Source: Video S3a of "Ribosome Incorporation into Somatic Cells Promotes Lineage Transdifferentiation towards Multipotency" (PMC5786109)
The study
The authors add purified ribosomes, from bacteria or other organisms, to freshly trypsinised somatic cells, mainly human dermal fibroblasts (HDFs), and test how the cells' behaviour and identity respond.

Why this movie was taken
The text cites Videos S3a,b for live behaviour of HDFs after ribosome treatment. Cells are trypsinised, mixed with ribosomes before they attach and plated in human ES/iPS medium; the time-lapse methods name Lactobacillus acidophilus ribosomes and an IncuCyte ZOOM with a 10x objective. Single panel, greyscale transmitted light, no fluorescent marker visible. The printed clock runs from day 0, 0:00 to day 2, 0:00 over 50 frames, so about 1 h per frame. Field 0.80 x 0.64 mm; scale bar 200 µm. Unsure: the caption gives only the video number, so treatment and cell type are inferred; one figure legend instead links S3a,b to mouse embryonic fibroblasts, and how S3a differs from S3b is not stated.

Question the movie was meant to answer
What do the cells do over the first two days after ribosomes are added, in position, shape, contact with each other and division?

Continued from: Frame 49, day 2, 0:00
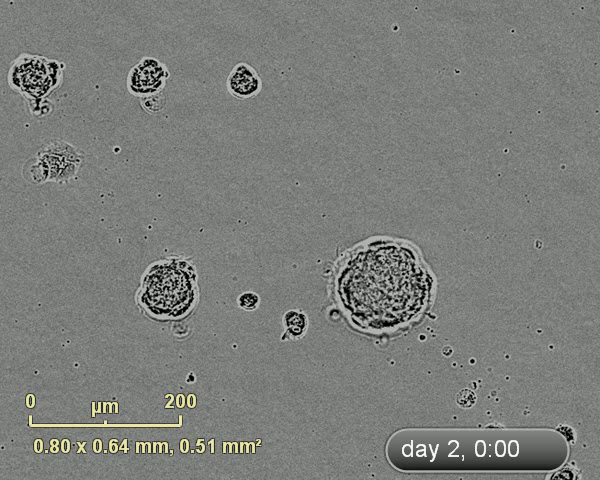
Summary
Trypsinised cells, probably dermal fibroblasts, can regain integrin grip on the dish or bind one another and contract; here cohesion mostly won. At day 0, 0:00 most were separate round cells or loose chains. From 2:00 the groups compacted, presumably through cell-cell adhesion and cortical actomyosin tension. From 3:00 to 5:00 cells sent out actin-like processes up to about 50 µm long, and one flattened at 4:00 but had rounded again by 5:00. From 8:00 aggregates grew mainly by meeting and merging. Drift probably brought many together; contact adhesion and contraction then closed each new boundary, through seams and notches lasting up to several hours. A star-shaped aggregate at 16:00–17:00 showed strong but reversible engagement with the dish. A few bodies did stay anchored: one aggregate and one small group kept nearly the same place from the first day to the end, and another mass settled successively over two attached cells. Some cells swelled, paled or fragmented. By day 2, 0:00 a near-round body about 140 µm across remained, with smaller clusters and one spread, spiky-edged cell or pair. Drift through the field prevents a true count of survivors.

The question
Largely answered for behaviour. The cells shift from scattered to clustered (day 0, 0:00 versus 5:00 and 11:00), and clusters merge and round up (day 1, 3:00 to day 2, 0:00). Position reflects passive drift, limited crawling and local anchorage. Most cells stay rounded; spreading is rare and usually temporary. Contacts tighten until internal borders blur, without evidence of cell fusion. No convincing division appears, although hourly frames could miss a mitosis and dense aggregates could hide one. The companion recording S3b, probably the untreated counterpart though its treatment is not stated here, behaves oppositely: many of its cells flatten by 1:00 and they cover nearly the whole field by 5:00. That contrast fits a ribosome effect but cannot prove it, and cell identity is not shown. In mouse adult fibroblasts, ribosome treatment gave floating clusters within 6 h and suppressed proliferation, while controls stayed attached and divided (PMC11240311). Treatment and cell type here are themselves inferred.

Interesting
1. Aggregates merge like viscous droplets, keeping seams for hours before rounding. Tissue surface tension may drive this; moderately sure, because drift and tilting affect the shapes. Trypsin lowers N-cadherin in mouse fibroblasts and its recovery accompanies compaction (PMC7787963), while integrin–fibronectin links can also bind aggregates (PMC2912296). Test with faster 3D imaging of two differently labelled populations, with N-cadherin or α5β1 blocking, or blebbistatin; mixing would separate rearrangement from simple packing.

2. Spread shape and hold on the dish come apart. The polygonal cell and the star-shaped aggregate rounded up again, but the cone-shaped group rounded up without leaving, and probably spread again in place on day 1 from 17:00. A mass that reached an attached cell on day 1 at 10:00 afterwards pivoted without drifting away. A few small adhesions, or captured attached cells acting as tethers, could explain this; the positions are clear, the cause uncertain. Test with traction force microscopy, paxillin imaging and fibronectin coating, against mock-treated cells.

3. Pale, swollen or vacuolated bodies sit on aggregate surfaces and some break up. Clusters may sort out injured cells, or these may be giant blebs or cells that docked from outside; low confidence. Test with membrane-integrity and caspase dyes, fluid-phase dextran to trace vacuoles, and tracking of whether bodies emerge from inside.

